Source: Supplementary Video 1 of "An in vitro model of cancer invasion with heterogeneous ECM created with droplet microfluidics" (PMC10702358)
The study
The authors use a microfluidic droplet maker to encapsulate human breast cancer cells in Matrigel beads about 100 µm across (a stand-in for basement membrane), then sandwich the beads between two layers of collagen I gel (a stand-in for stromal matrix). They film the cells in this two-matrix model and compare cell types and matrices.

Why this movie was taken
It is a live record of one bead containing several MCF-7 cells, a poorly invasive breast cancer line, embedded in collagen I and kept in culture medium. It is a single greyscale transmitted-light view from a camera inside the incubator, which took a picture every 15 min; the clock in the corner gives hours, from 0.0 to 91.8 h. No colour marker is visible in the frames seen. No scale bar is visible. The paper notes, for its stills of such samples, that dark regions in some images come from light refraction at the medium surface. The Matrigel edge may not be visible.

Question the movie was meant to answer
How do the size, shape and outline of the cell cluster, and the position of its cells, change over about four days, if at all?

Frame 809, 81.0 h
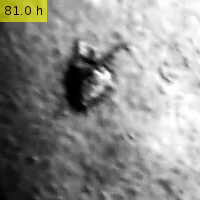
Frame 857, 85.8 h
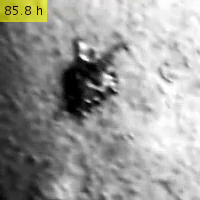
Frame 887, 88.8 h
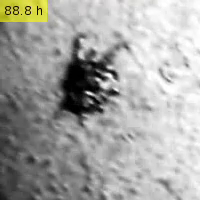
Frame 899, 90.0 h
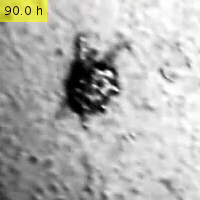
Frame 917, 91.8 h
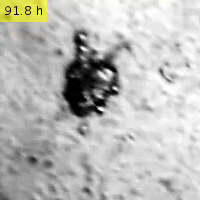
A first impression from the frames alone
A poorly invasive line grows an attached process in two steps, and the process then resolves into a row of beads. Seen: a pale body pushes out at about 78-81 h, holds its reach to about 86-87 h, lengthens again, and by 91.8 h is about half as long as the main body, with two to three rounded bright spots in file. Gel marks stay put. Known: MCF-7 cells usually stay as cohesive, poorly invasive clusters in laminin-rich gel. Inference: the pause could mark an obstacle, such as the Matrigel-collagen interface, crossed only after matrix remodelling or pressure build-up. The beads could be several cells in file, or one process pearling under cortical tension. A collective strand and a pearled single-cell process would mean very different invasion mechanisms.

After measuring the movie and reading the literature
Cancer cells leave a bead in halting steps
In one filmed bead, a single file of breast cancer cells pushed out into the surrounding gel, nearly stood still for about seven hours and then lengthened again; the paper already reports the escaping file and shows separate nuclei in it, but not the halting, which happens outside the bead's estimated edge and has no tested cause.

First, the limits: this is one process of one bead, and the movie has no nuclear label, no visible bead edge and no partner movie. What the cells in the process were doing, and why it slowed, cannot be tested here.

What is seen. A process leaves the upper rim of the cluster of MCF-7 cells, a line that usually stays together. Its tip moved out between about 79.6 and 81.5 h, stayed near one position until about 88.6 h, then moved about 5 px, near 9 um. All 18 versions of the tip measure show the step, 17 of them at 4-6 px, and gel marks moved no more than 0.4 px vertically. Three measurements weaken a strict 'halt'. With glare images left out, the tip creeps outward at about 0.45 um/h. The two halves of the standstill slope in opposite directions. The light changes at the step itself. A slow phase followed by a faster one is the safe claim.

The first reader's start at 78 h is too late: a bright body stands at the same site at about 63 h and reaches further by 70 h. It fades near 73-76 h, but a fixed mark changes brightness too, so withdrawal is not shown.

What it is. Late images show three spots in file, about 20 um apart, in 9 of 10 distinct images. Fig 7E shows the stained nuclei of this bead, with three invaded nuclear objects in line above it and a maximum distance of 50 um; my end tip agrees. A file of cells is therefore far likelier than one pearled process, although I matched the two by side, direction and length only. The text already describes a leader and a train of cells, and Fig 5 M,N marks the site.

Why it slowed. The proposed interface fits poorly: the tip stood about 33-39 um outside the estimated bead. The earlier stand near 63 h lies at that edge and fits better. At the later step one upper spot gives way to two. A follower moving up or a tip-cell division would both do this; mitotic pushing in collagen and mitotic cells at strand tips are known in MDA-MB-231. This is a coincidence of one event.

Verdict. The process and the file of cells are in the source paper. Only the uneven timing of this strand is left, as a lead. Deciding test: label nuclei and bead, film several beads, and ask whether each advance follows a new nucleus in the file.

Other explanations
1. One process pearling under cortical tension. For: evenly spaced spots. Against: three separate nuclear objects in file. About 5%.
2. Standstill caused by the Matrigel-collagen interface. Against: tip 33-39 um outside the estimated bead. The bead edge is unseen, the bead may be off-centre, and Matrigel could be carried outward with the cells. About 10%. For the first stand at 63-68 h, about 52 um from the centre and so at the estimated edge, about 40%, untested.
3. Cell addition at the second step. For: the upper spot at y 46-47 is replaced by spots at 39 and 50 as the tip moves. Tip-cell division about 20% (mitotic cells push collagen along the division axis, PMC7887597); follower moving up about 40%. Against: no nuclear label, no clear mitotic figure, images 885-891 fit either; one event only.
4. Optical change. For: brightness shift at frame 887, glare at 813-849. Against: gel marks fixed to 0.4 px, step in 18 of 18 tip measures, new position kept for 3 h. About 15% for the timing; under 3% for the process.
5. Dead or extruded bodies. No death label; structure lengthens and stays attached. About 5%.
6. Process at another depth, only overlapping. Attached at its base in the views made. No z-stack of the live movie. About 3%.

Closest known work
PMC10702358 (opened): nearest and the source; same bead, same process, leader plus train, nuclei counted. Left as new: only the uneven timing of one strand, its distance from the estimated bead edge, and the change in spots at the step.
PMC10605924 (opened, passages): basement-membrane-wrapped cancer spheroids in collagen send 30-100 um single-cell protrusions that extend and retract at about 21-25 um/h. Same: dynamic breach. Differs: slender 2-4 um arms, not a cell file; MCF-7 not among the passages returned.
PMC11348062 (opened, passages): mitotic cells enriched at leader positions, G2 cells stream forward. Differs: shown in MDA-MB-231; no stepwise front in the passages read.
PMC7887597 (opened, passages): mitotic pushing in collagen, single MDA-MB-231 cells.
PMC9498339 (searched, no match for MCF-7 or retract); PMC4587946 (abstract and introduction passages).

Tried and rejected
- Contrast threshold over the whole column for the tip: jumped between gel texture and process; replaced by the dark-cap edge and tested in 18 versions.
- Complete halt: rejected as stated, because glare-free images creep outward.
- Withdrawal at 73-77 h: not kept, because the fixed mark's relative brightness changes too.
- Radial kymographs at lower-left and bottom for a second halting process: outward growth seen, but shading at frames 451-573 prevents a clean repeat.
- Matrigel edge for the long standstill: distance argues against.
- Vertical gel drift: excluded for frames 795-917. Horizontal shifts of 1.5-4 px and one vertical shift of -2.2 px (hook region, frame 845, glare) in a check used a poor reference and were not used.
- Literature: nine searches, no match seen for an uneven MCF-7 strand from a Matrigel bead in collagen.

